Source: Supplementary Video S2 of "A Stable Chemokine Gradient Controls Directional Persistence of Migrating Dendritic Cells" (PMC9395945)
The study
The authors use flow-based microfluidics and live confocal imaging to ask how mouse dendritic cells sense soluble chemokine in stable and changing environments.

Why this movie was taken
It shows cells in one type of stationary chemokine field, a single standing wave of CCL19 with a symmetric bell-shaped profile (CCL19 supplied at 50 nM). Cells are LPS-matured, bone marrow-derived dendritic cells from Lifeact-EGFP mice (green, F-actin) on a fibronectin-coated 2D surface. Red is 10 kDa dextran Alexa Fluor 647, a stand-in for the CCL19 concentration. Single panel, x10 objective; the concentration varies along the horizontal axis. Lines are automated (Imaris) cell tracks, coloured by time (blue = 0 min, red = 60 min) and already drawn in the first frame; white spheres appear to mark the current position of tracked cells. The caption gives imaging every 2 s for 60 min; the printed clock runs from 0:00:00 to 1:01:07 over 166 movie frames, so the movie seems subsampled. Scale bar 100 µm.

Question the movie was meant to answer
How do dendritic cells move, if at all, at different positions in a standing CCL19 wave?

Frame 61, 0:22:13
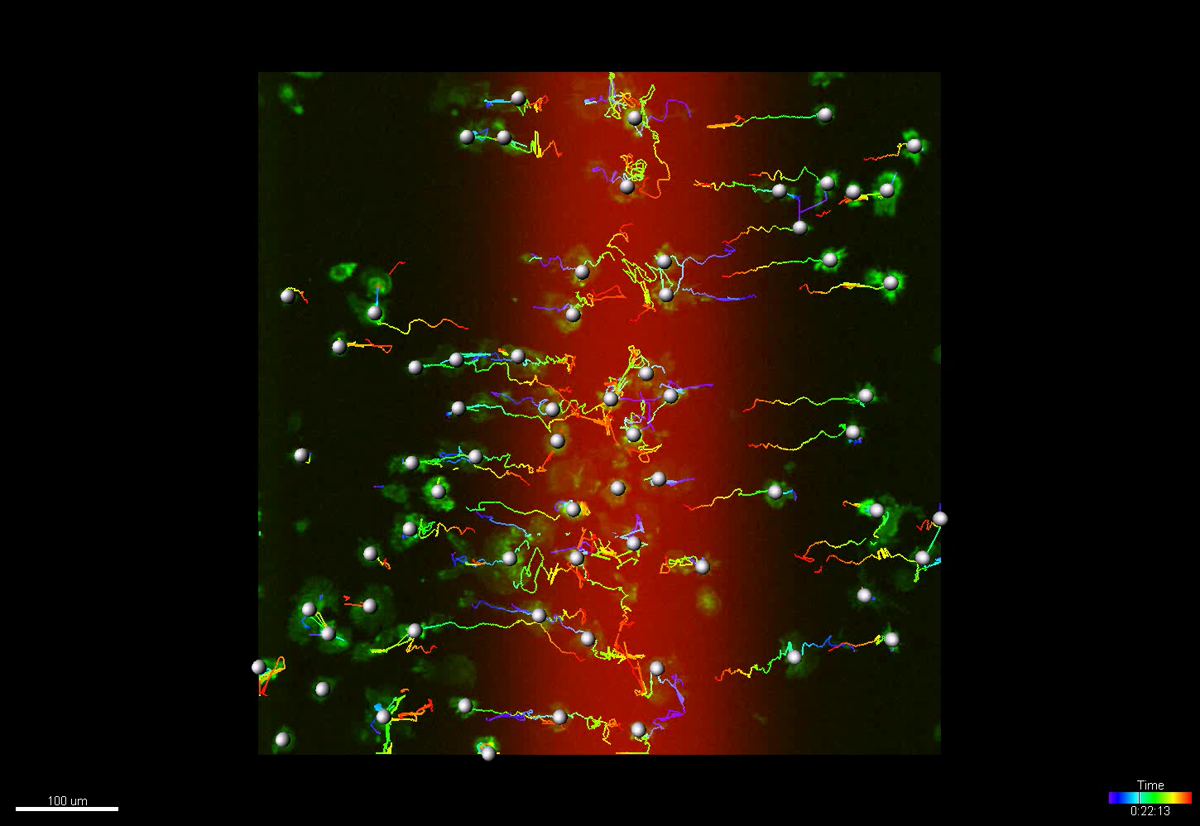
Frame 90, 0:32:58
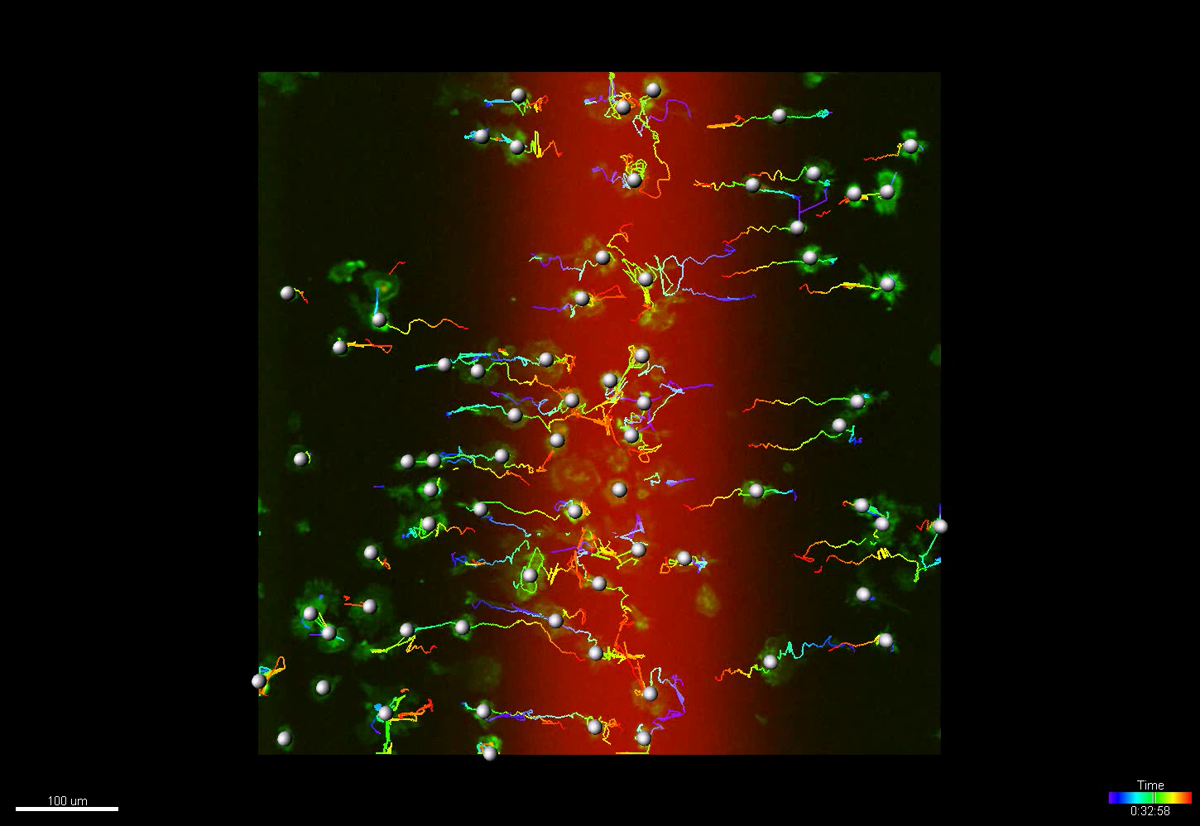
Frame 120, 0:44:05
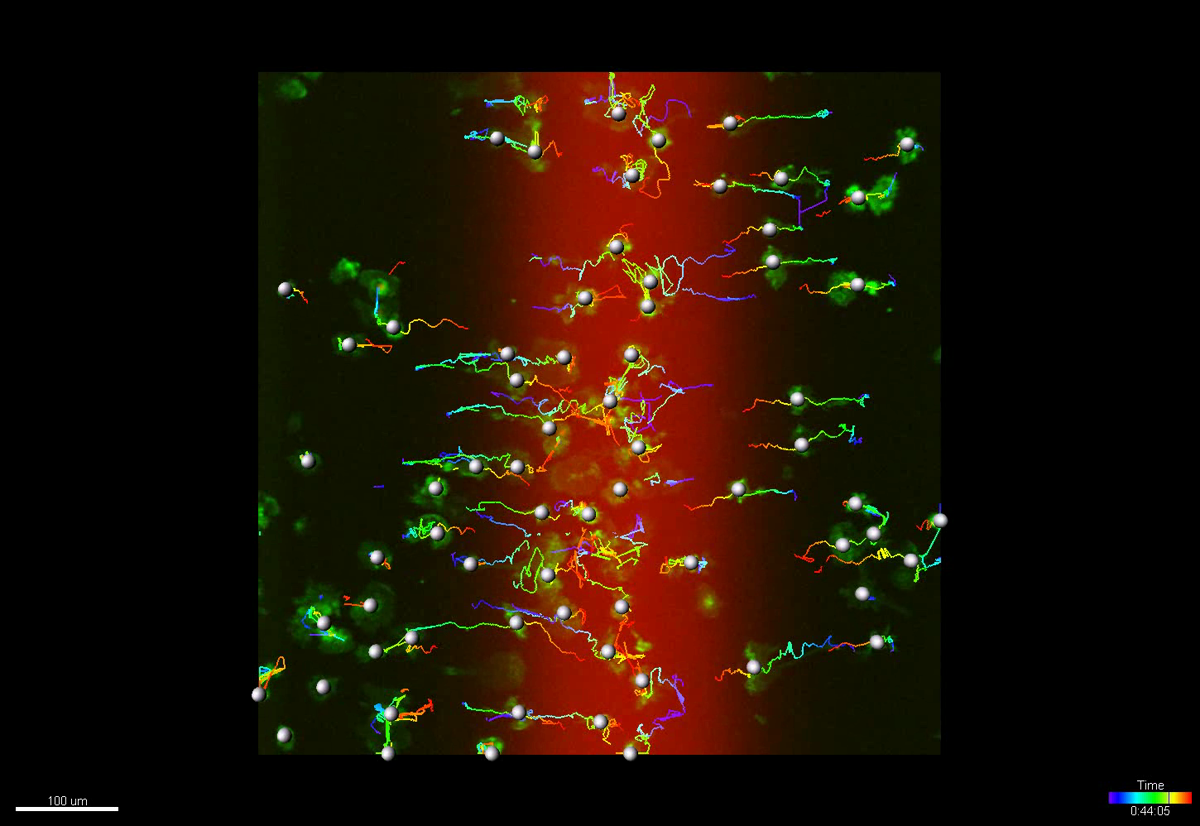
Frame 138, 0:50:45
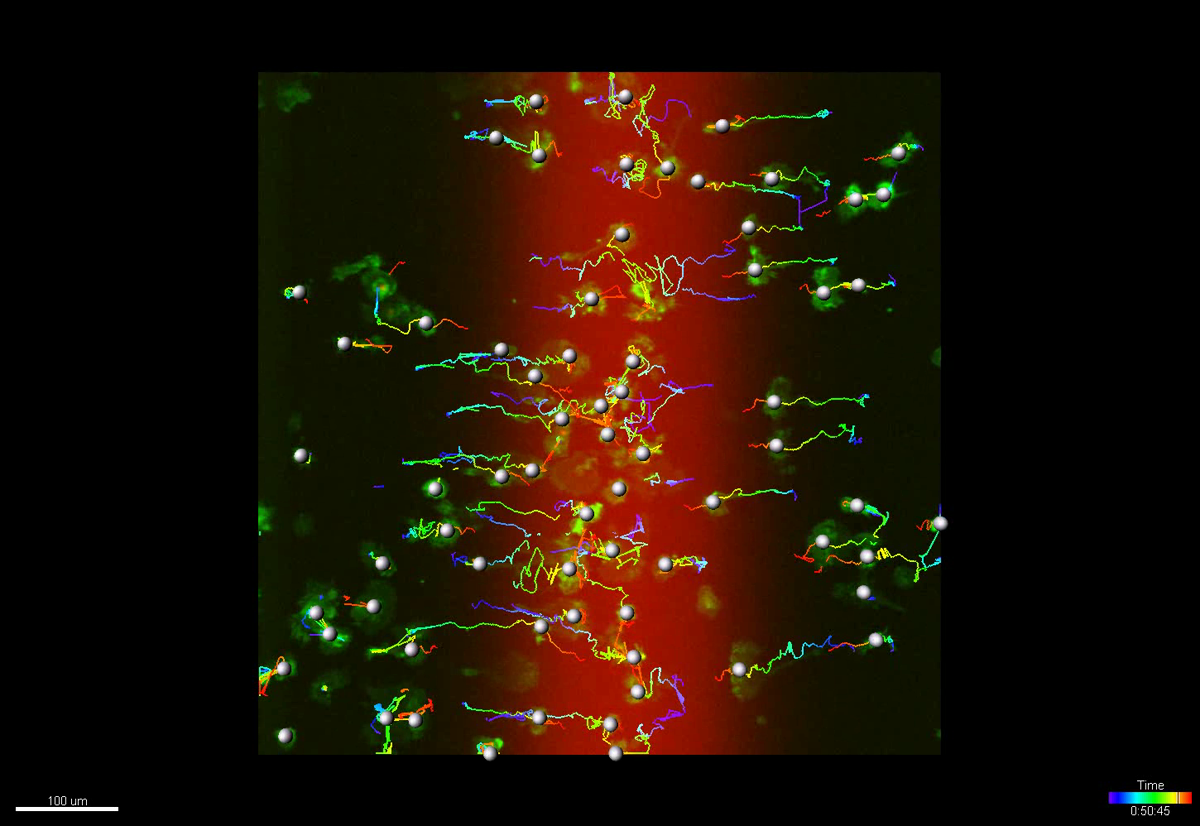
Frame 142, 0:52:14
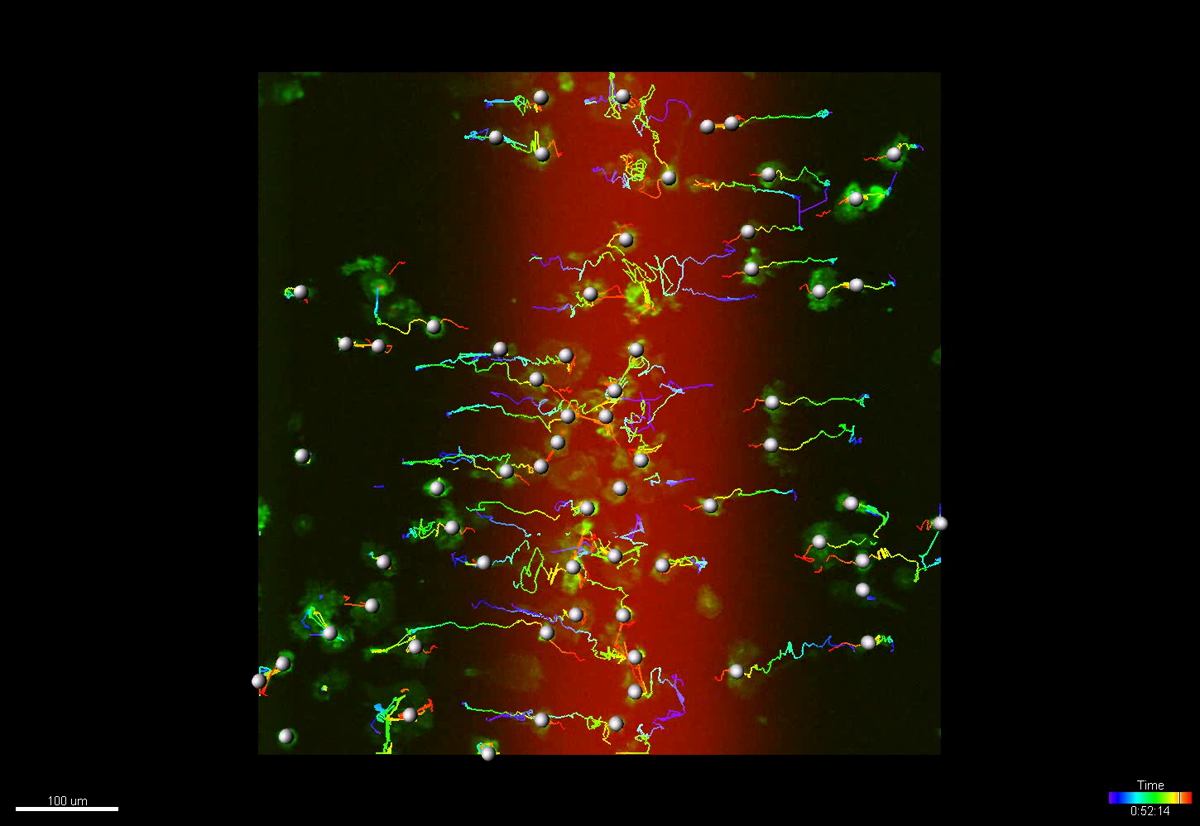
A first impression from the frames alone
Outer cells wait tens of minutes in an almost unchanging field, then leave at full crawling speed. Frames: inner-flank cells climb within minutes. Many outer-flank cells hold position for 30-50 min, then climb at about 3-5 µm/min, as fast as earlier starters. In the kymograph two neighbours leave their line around frames 112-116 and 138-140. Inference: weak CCL19 may set the chance per minute of locking a front, rather than crawling speed, so waiting would be a stochastic polarization step. An outward-creeping cue could also give a distance-ordered delay: slow CCL19 build-up on fibronectin, or a relay signal from cells already recruited. Long-lasting bound chemokine is less likely, because cells in a sister movie stall when the gradient is removed.

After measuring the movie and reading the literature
Far dendritic cells wait, then set off late
In one movie of immune cells beside a nearly steady band of attractant, 19 of the 20 far cells that set off did so only after at least 20 minutes, then moved at ordinary speed, and cells starting farther away tended to leave later; why they wait was not tested.

The cause could not be tested: there is no chemokine-free movie, labelled CCL19, blocker or density series. Two of three measured sister movies also fail to repeat the delay.

What is seen is solid in this movie. Beyond 195 µm from the wave crest, 20 of 28 dendritic cells departed, 19 of those after at least 20 minutes and 13 after at least 30; inside 140 µm, five of six left, all by 11 minutes. Raw GFP kymographs show the late departures as sharp bends, independent of the Imaris spheres. Late leavers climb about as fast as early ones (medians 3.6 and 4.2 µm/min).

Departure tends to follow distance (concordance 0.77, 45 cells, p=0.001; left 0.82, right 0.67). It is a tendency: one cell at 227 µm left by 7 minutes, one near the border at about 20, two at 173-174 µm differ by 25 minutes, and ten were never seen to leave. For two right outer cells, slow creep precedes fast movement, so timing depends on definition.

Chance polarization, the first reader's preference, is not excluded. The left flank fits it; the right flank is too regular for it (18 cells, shape 2.1-2.4, p<0.004), and the pooled answer depends on the travel-time allowance.

The field is nearly, not perfectly, still. The right dextran foot is flat or falling during departures, but the left contour creeps out and the flow jumps at frames 139-141, exactly when one quoted departure and two outer cells' fast movement occur. Dextran is only a surrogate and the outermost dose is unmeasurable.

Video 1 repeats long waits: two inner cells leave at 8-10 minutes, intermediate ones at 24-34, outer ones at about 36-46. Order is coarse, with inversions: x=280 after x=220, and x=170 after x=95. A 10-px gradient shift accompanies a joint departure of three outer cells. In Videos 3 and 4, all 22 hand-picked cells start within 13 minutes without significant order; selection and unknown exposure start limit that test. Supplementary Figure 2H likewise shows no obvious long wait.

Figure 3 displays these tracks, time-coloured, and Figure 2 reduces low-zone cells to 60-minute totals; neither measures waiting. PMC9234131 concerns whether distant cells sense CCL19, not when. What remains new is a measured, distance-ordered delay in one movie. I favour a latency lengthening with weaker CCL19 (about 45%, inferred), with chance or gradient drift each about 20%, and relay about 10%, feasible since these cells climb LTB4.

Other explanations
1. Memoryless chance of polarizing with a dose-dependent rate, the first reader's favourite (~20%). Not excluded overall: corrected pooled Weibull shape 1.12, p=0.42 with a 3-min travel allowance (1.46, p=0.009 without); left flank 0.88-1.22, p=0.27-0.47, fits chance. Only the right flank rejects it (18 cells, shape 2.06-2.35, p=0.004-0.0007).
2. Small outward drift of the soluble gradient (~20%). For: in Video 1 the front moved ~10 px out at 46-49 min, near the joint departure of three touching outer cells, with foot red up from 2.1 to 3.5 at x=220; the main movie's left contour creeps out. Against: right foot flat or falling during departures; Video 1 front steady during the 24-36 min departures.
3. Relay from recruited cells, contact, or bound CCL19 (~10%). For: distance order; the paper itself shows DCs climb stable LTB4 gradients (Supplementary Figure 2I,J). Against or untested: flow runs perpendicular to the gradient, which should carry a soluble signal sideways; authors say CCL19 lacks the GAG-binding tail and cells stop within ~50 s of removal.
4. Flow glitches as trigger (~5%): could fit the ~50-min right-flank cells, not earlier ones.
5. Tracking artefact: excluded for bends visible in raw GFP; identity swaps remain in clusters.

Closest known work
Nearest opened: PMC9395945 (source), same cells and tracks; what is left as new is only the measured waiting time, its order with distance and the unrelated speed. PMC9234131 (opened, passages): human DCs in 3D collagen, distance from source and gradient shape decide whether a cell senses CCL19, and dextran is an imperfect surrogate; no delay passage returned by my terms. PMC8033042 (queried, no passage matched; otherwise abstract only): CCL19 chemotaxis of human DCs under agarose. PMC7066204 (abstract only): too dilute an attractant is too shallow to sense. The LTB4-relay record PMC8262914 (listing only) has an associated retraction listing, PMC8262912, so it is not relied on. Checks returned no report of distance-ordered DC departure; this is a limited search. That weak stimuli give slow responses is general knowledge, not tested against an opened paper.

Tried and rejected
Auto-linking gave 161 fragments; stitching and hand additions followed. Cell H410 had been given departure 0 by a stitching fault; corrected to 23.4 min or dropped, order is unchanged (0.766 or 0.765). My first draft said cells beyond 250 µm left only after 32 min: wrong, one left at ~20 min. It also leaned too hard against chance polarization, which only the right flank rejects. Video 1's automatic tracker merged neighbouring cells, so its rho (0.60) is not used. Far-field red rise rejected as a dose signal because green background rises too. A single global switch-on rejected: departures span 2 to 53 min. A front speed (8 or 22 min per 100 µm by flank) is dropped: the flanks disagree and it omits non-leavers.

